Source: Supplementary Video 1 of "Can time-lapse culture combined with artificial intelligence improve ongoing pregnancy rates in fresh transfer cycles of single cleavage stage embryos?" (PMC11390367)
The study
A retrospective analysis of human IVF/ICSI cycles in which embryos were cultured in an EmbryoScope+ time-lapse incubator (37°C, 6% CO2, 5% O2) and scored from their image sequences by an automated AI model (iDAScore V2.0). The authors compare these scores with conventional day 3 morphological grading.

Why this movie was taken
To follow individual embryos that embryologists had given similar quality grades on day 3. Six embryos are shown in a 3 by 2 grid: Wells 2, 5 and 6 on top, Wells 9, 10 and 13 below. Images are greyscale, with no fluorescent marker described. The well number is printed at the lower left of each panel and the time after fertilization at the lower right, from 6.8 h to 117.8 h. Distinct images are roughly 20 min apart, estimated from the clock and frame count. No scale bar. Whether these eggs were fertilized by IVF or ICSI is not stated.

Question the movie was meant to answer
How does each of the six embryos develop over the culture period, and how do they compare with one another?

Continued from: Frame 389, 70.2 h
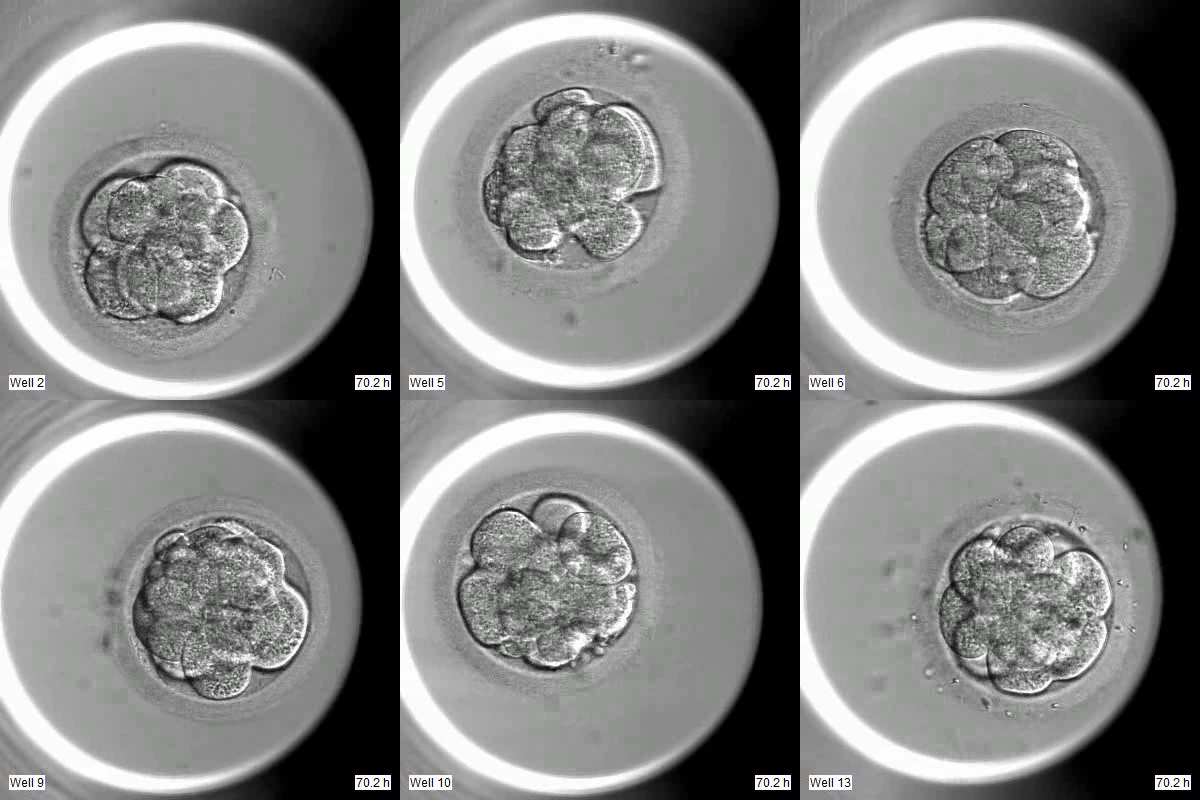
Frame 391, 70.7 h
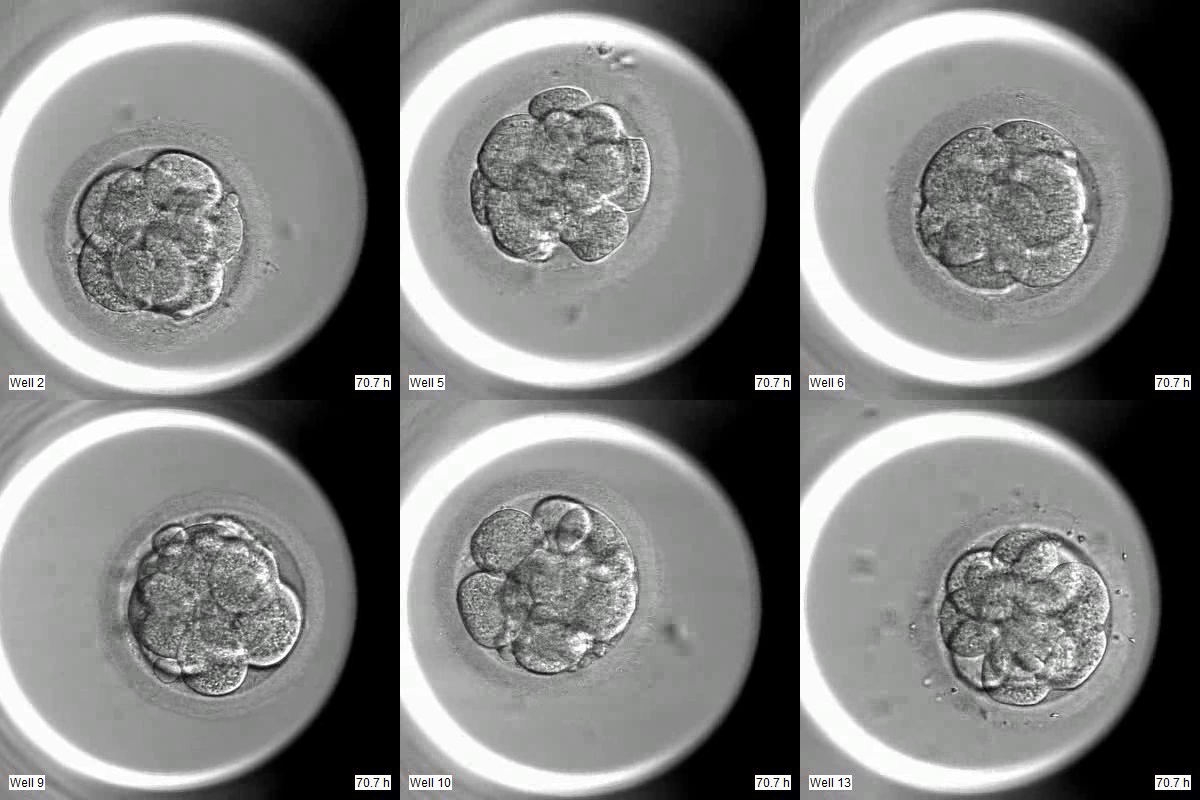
The embryos remain loosely joined clusters of blastomeres, and none has compacted. All six wells shift slightly at once, so a small tilt or refocus could account for some of the apparent cell rearrangement over this half hour.

Well 13 shows several small, wedge-like profiles around its centre where broader cells lay, which again favours a fourth cleavage under way. In Well 5, the large cell beneath the zona gives way to smaller outlines, and a neighbouring cell bulges further, consistent with continuing divisions.

Well 10 looks most rearranged: two cells stand out as separate spheres, and a small round outline now overlaps the pale marginal cell. This could be mitotic rounding, a new small cell or a fragment brought into view; no furrow settles it.

Well 6's borders blur again after sharpening, while its outline looks smoother. Early adhesion is possible, but this back-and-forth is weak evidence for it. Wells 2 and 9 still have distinct, bulging cells, without a clear new division.

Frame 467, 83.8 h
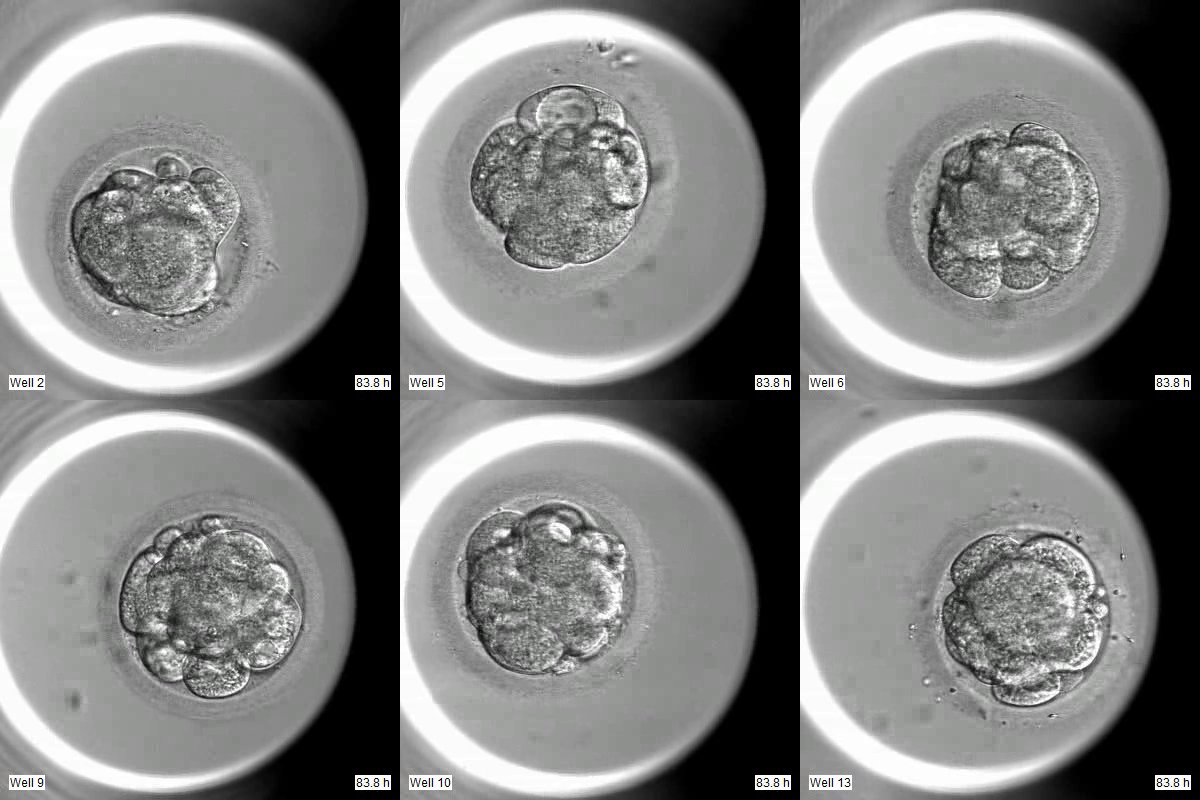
The embryos begin compacting: blastomeres enlarge their contacts and flatten against one another, so borders fade. In human embryos generally, this depends on E-cadherin adhesion and rising actomyosin tension at cell surfaces facing the outside, and prepares inner and outer cells for different fates.

Well 6 leads, with a nearly continuous mass by 76.8 h, so its earlier border softening, which I called weak evidence, probably was early adhesion. It does not hold: a deep cleft separates broad lobes at 79.3 h, and smaller marginal cells stand out by 83.8 h. Well 10 likewise smooths at 74.8 h, then bulges again. Mitotic rounding probably loosens contacts, though rotation could contribute.

Well 13 keeps distinct cells through 76.8 h, then blends them into a central mass bordered by flattened cells. Well 9 is similar but keeps more rounded marginal cells. Wells 2 and 5 join most of their mass while leaving small bodies or a rounded cell outside, perhaps excluded. No blastocyst cavity is evident.

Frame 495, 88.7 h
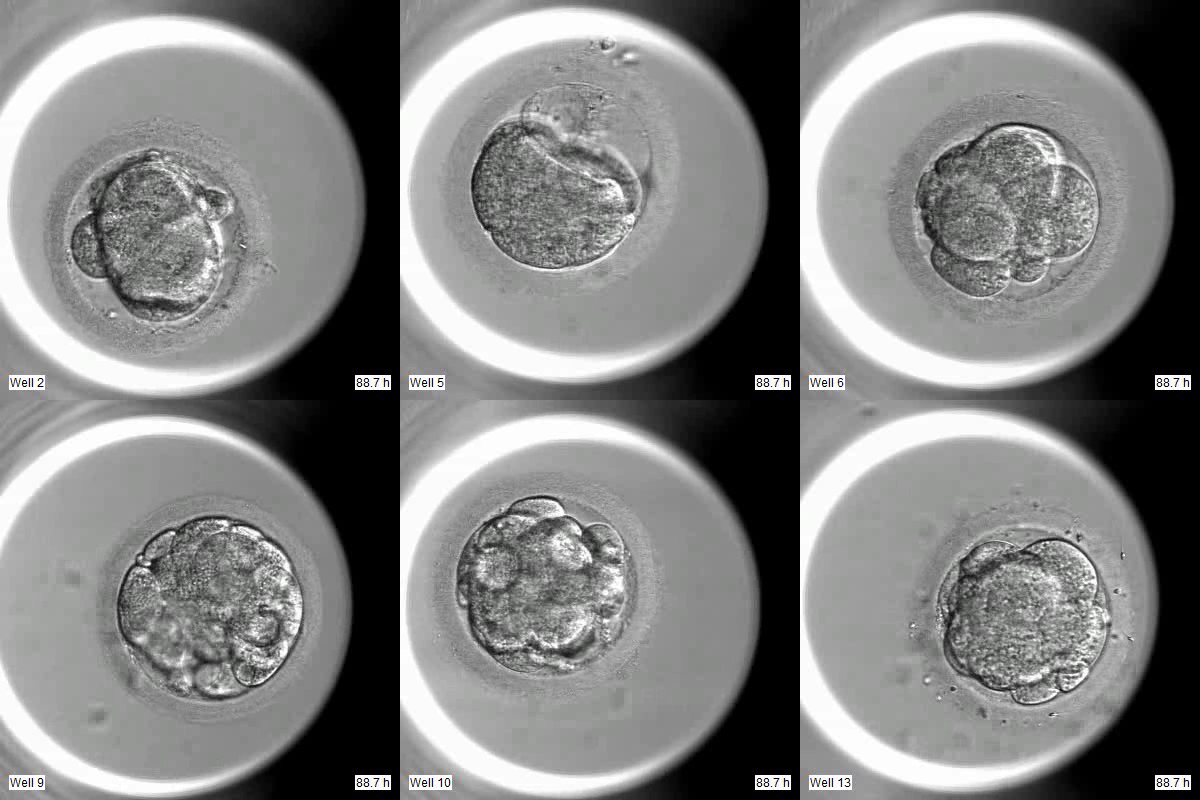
Compaction now becomes strongest in Well 5, whose blastomeres seal into one smooth, granular mass with almost no visible borders. Its outline smooths by about 86.2 h. The mass then draws away from one side of the zona and leaves a pale, rounded body and smaller material outside. This strengthens the earlier suggestion of exclusion; the body is probably a cell or large fragment that failed to adhere, and it now looks faint, through degeneration or defocus. Actomyosin tension along the outer surface would explain the rounding and shrinkage.

Well 2 also tightens, into an oval mass with a rounded body on each side. Well 6 smooths into two broad lobes near 85.6 h, but distinct cells bulge again by 88.7 h, so its compaction still does not hold. Well 13 keeps a central mass ringed by changing marginal cells.

Wells 9 and 10 flatten their outer cells against the zona. Well 10 first shows pale, round bodies, either rounded cells or vacuoles. Well 9's pale patch could be early fluid, but no defined cavity is visible.

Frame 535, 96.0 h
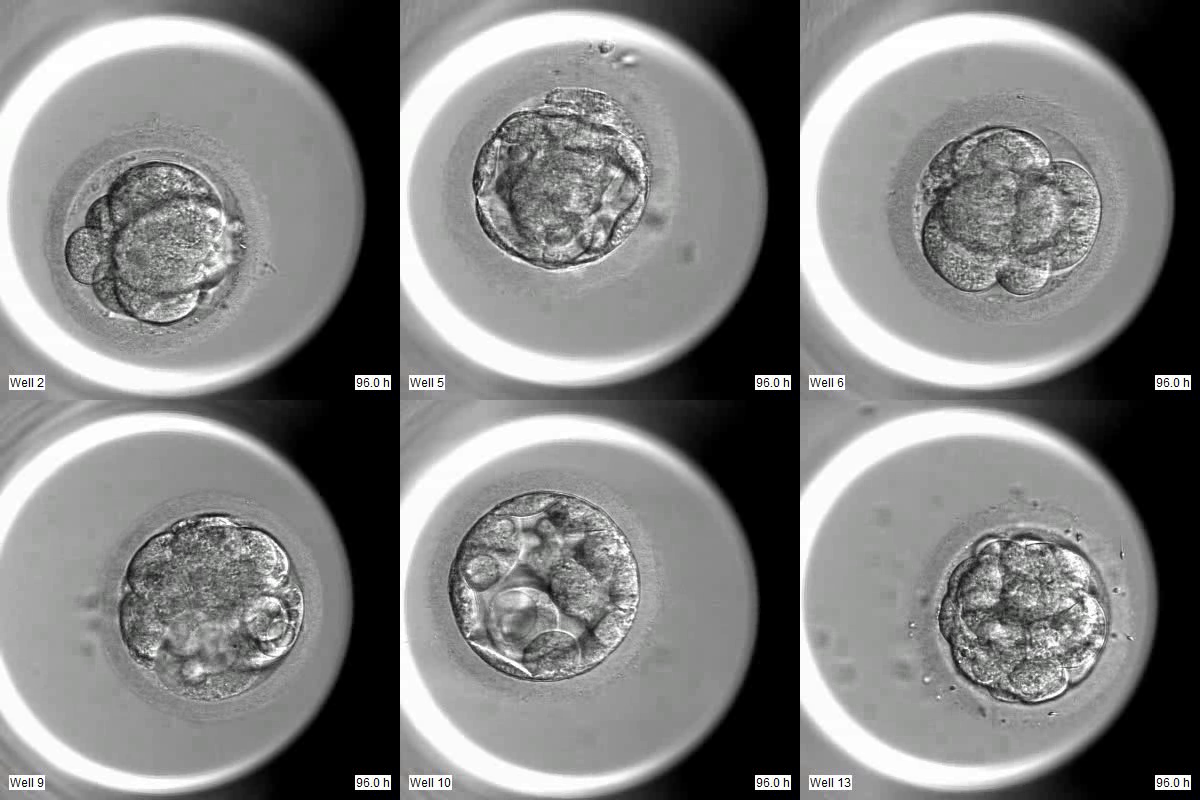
Well 10 begins to form a blastocyst. A clear space opens between its cells by 92.3 h, sharpens at 93.5 h and widens by 95.2 h into several fluid-filled compartments, crossed by thin strands that are probably stretched cells or contacts. In mammalian embryos generally, outer cells seal with tight junctions and pump sodium inward; water follows and pries contacts apart, and small lumens merge. Here the outer cells now line the zona smoothly. One pale body noted earlier persists as a granular sphere beside the fluid, which favours a cell over a vacuole.

Well 5 stays compact until 92.3 h, then abruptly spreads by 93.5 h. Pale gaps beneath flattened outer cells suggest early cavitation by 96.0 h; the excluded body remains outside.

Well 2 loses its compact outline by about 91 h and Well 6 stays coarsely lobed, so both lag. Well 13 shows more, smaller cells by 95.2 h, probably after divisions. Well 9 bulges, then smooths again, without a defined cavity.

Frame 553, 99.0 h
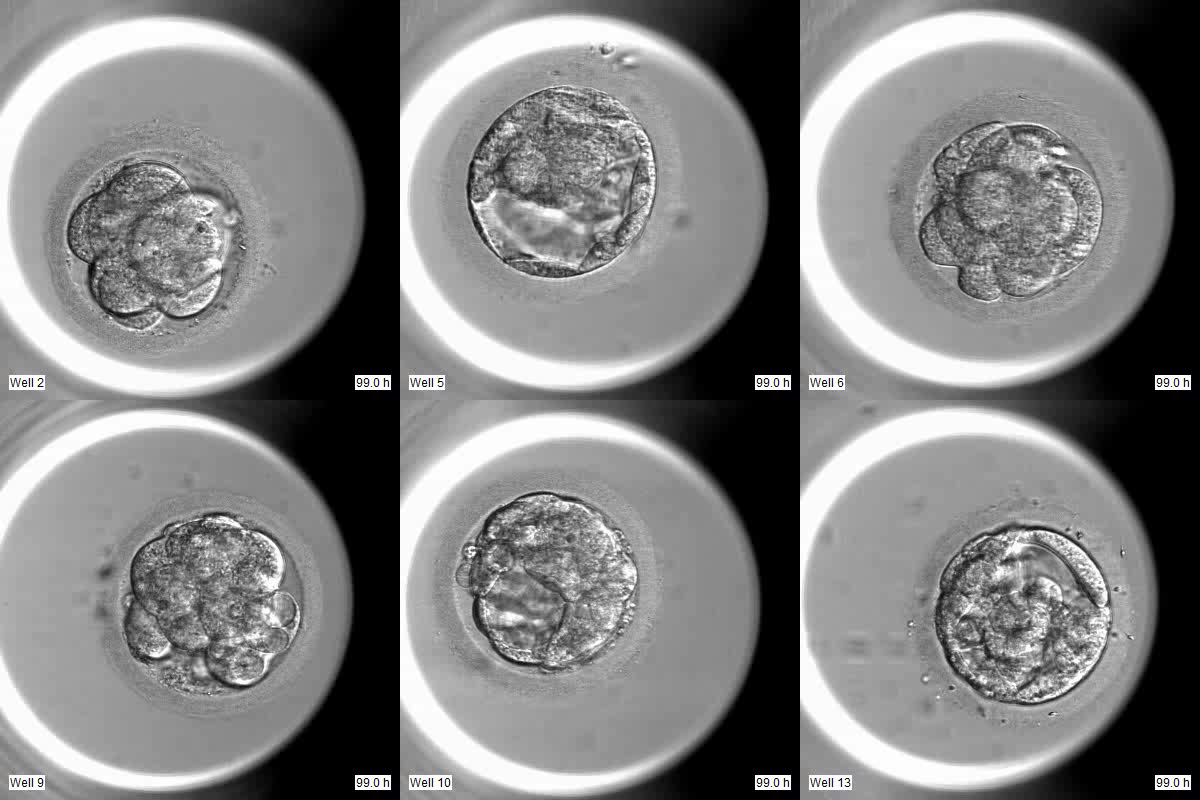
Well 10's young blastocyst collapses while Well 5's cavity grows. Well 10 stays expanded through 97.1 h, then its outer layer pulls away from the zona from about 97.7 h, cells thicken and bulge, and the open compartments shrink to one smaller fluid space by 99.0 h. Leakage through a loosened tight junction, perhaps during division, with actomyosin contraction, would explain this. Blastocysts often re-expand afterwards. Small bodies now lie outside its outer layer.

Well 5's scattered gaps give way to one broad cavity by 97.7 h, which keeps widening as outer cells stretch against the zona. Cells gather opposite it, possibly the future inner cell mass. The excluded body is no longer distinct, perhaps flattened against the zona or hidden.

Well 13 smooths from about 97.7 h, and clear gaps suggest early cavitation, with a crescent-shaped cell at its edge. Well 9's pale area shrinks as its cells bulge after 97.1 h, perhaps losing early fluid. Wells 2 and 6 reshape into lobes without a cavity.

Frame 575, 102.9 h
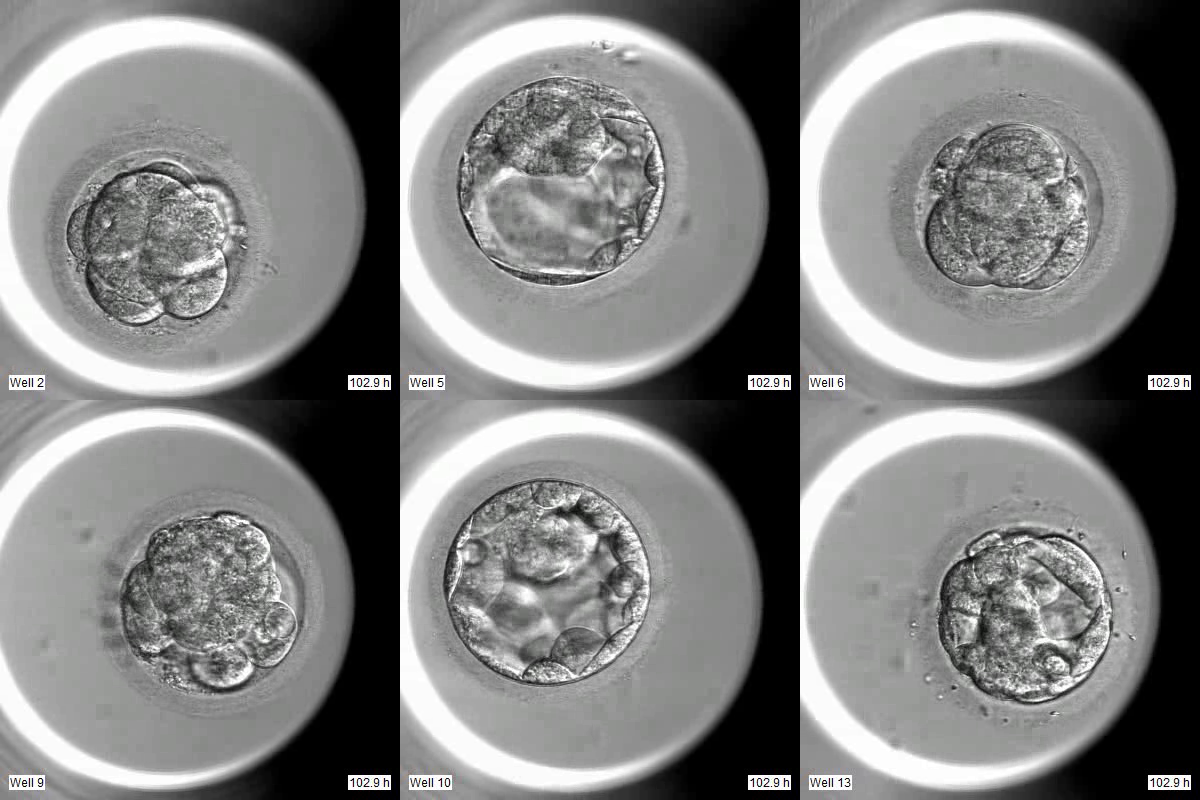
Well 10 recovers from its collapse, so its outer epithelium has probably resealed and resumed pumping. Re-expansion starts at about 99 h and is gradual: the embryo has regained only part of its lost width by 100 h and reaches its former width at about 101.8 h. Small fluid spaces merge into a broad cavity, and by 102.9 h the embryo is about 6% wider than before the collapse and the zona looks thinner. A cell cluster projects into the fluid, perhaps the inner cell mass, while several rounded cells along the wall are not yet flattened.

Well 5 expands steadily without collapsing. The cells opposite its cavity draw into a more compact clump, strengthening the inner cell mass reading, while the outer cells stretch thin.

Well 13's spaces shift and its outline briefly becomes lobed around 102 h, but clear gaps remain, so cavitation is tentative.

Well 9 instead compacts into a granular mass from about 101 h, leaving rounded cells or fragments outside. Its earlier pale patch was therefore probably not a lasting cavity. Well 6 smooths by 99.9 h and Well 2 reshapes near 102 h; both remain without a cavity.

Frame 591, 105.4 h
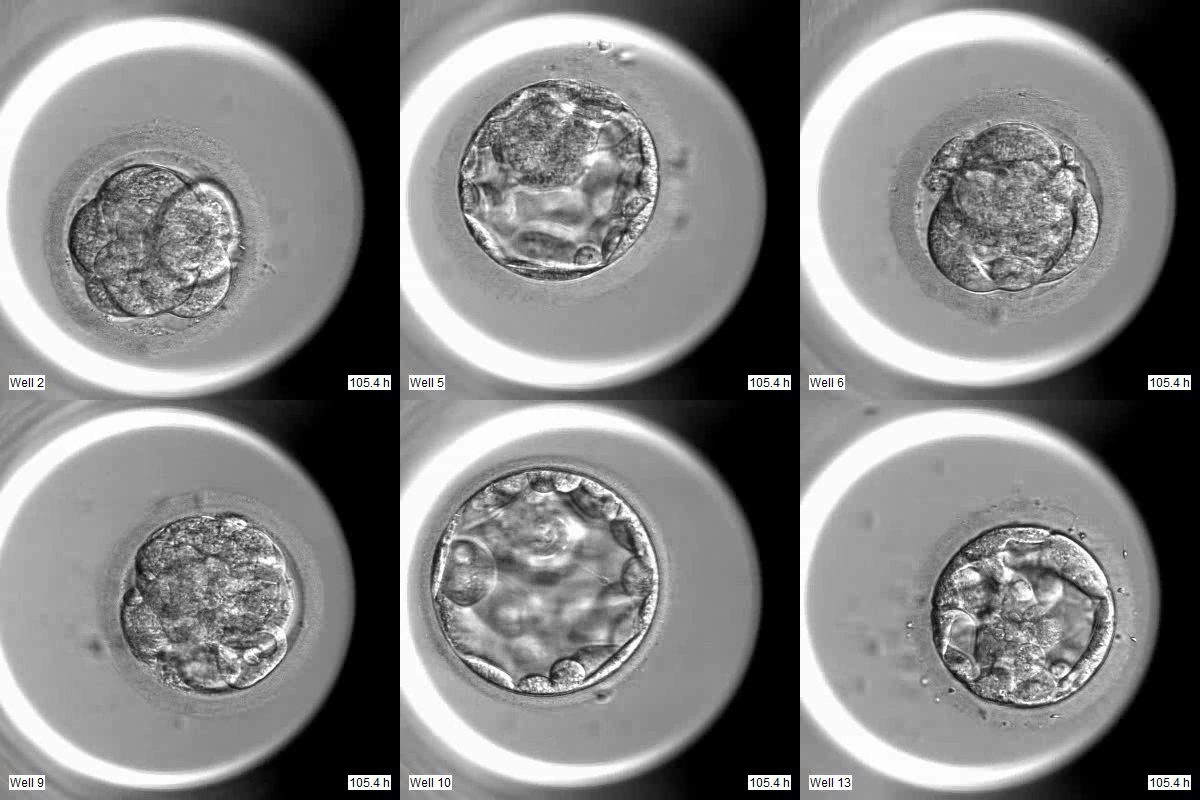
Well 10's outer epithelium keeps pumping, and its sustained expansion supports a good seal: by 105.4 h the blastocyst is about a tenth wider and its zona thinner. Several wall cells still bulge inward. The cluster I suggested as an inner cell mass becomes less distinct, so that reading is weaker, though it may only have left focus.

Well 5 interrupts its growth with a brief, partial contraction. Around 104.6 h its outer wall opposite the inner cell mass buckles inward, then returns toward the zona by 105.2 h, leaving a slightly smaller cavity and thicker wall cells. A small leak with cortical contraction, perhaps during a division, would explain this.

Well 13 now cavitates convincingly, as a clear space persists and the embryo widens. Well 9 draws its protruding cells back into a rounder mass, so they were not lastingly excluded; no cavity is defined. Well 2 shifts overlapping lobes and Well 6 changes little, both still without a cavity.

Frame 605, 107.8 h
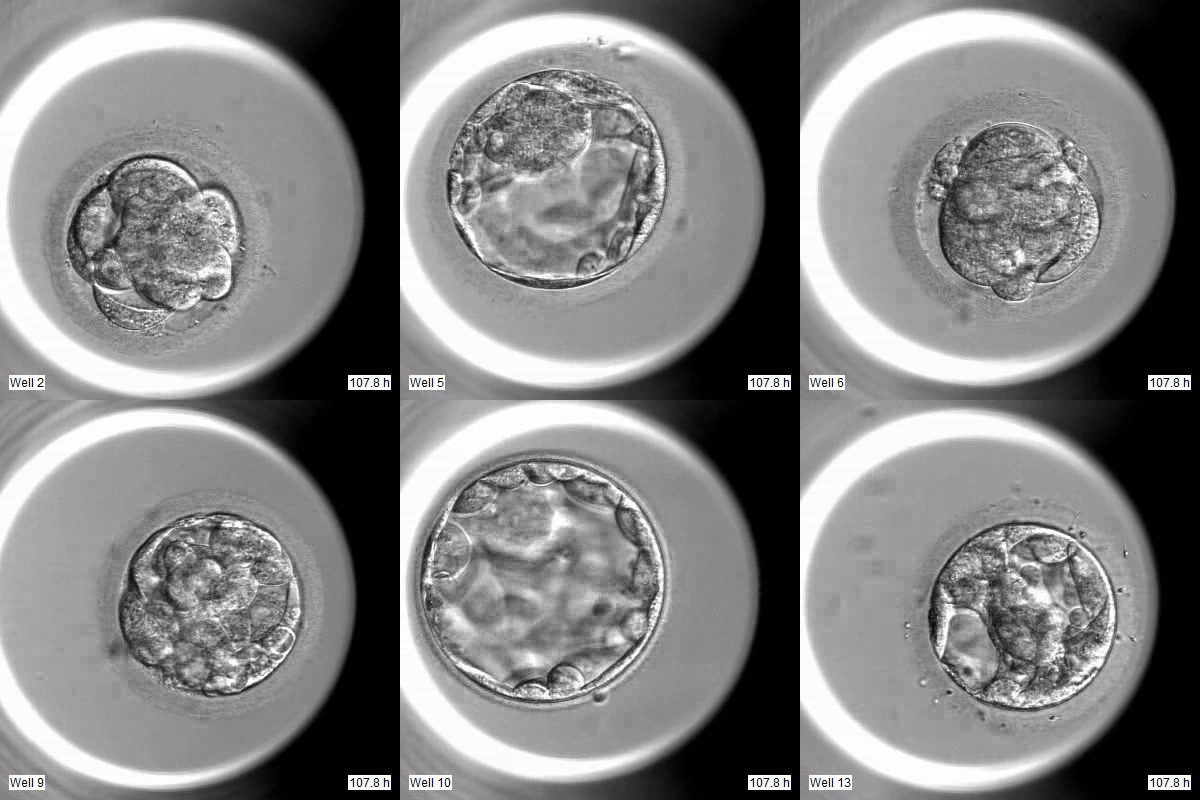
The outer epithelium of Well 5 has resealed and resumed net pumping: its blastocyst regains the lost volume and ends about a tenth wider, over a thinner zona. Its inner cell mass is now a compact, sharply bordered clump, probably through stronger cohesion. Well 10 also widens, by roughly 7%. A large rounded cell on its wall gives way to thin, pale outlines, perhaps as it flattens, and a granular patch reappears near the place of the earlier cluster.

Well 13 falters briefly: by 105.9 h its wall notches inward and rounded cells crowd one fluid space. That space reopens by 107.1 h while the opposite compartment enlarges, consistent with a small leak and recovery. A thick cell column still divides the lumen.

Well 9 widens slightly, and stretched outer cells border a pale marginal space by 107.6 h, possibly beginning cavitation. Well 2 tightens its central mass, leaving a cell bulging beside it. Well 6 extends a small protrusion toward the zona by 107.1 h, either a bleb or a displaced cell; neither has a cavity.

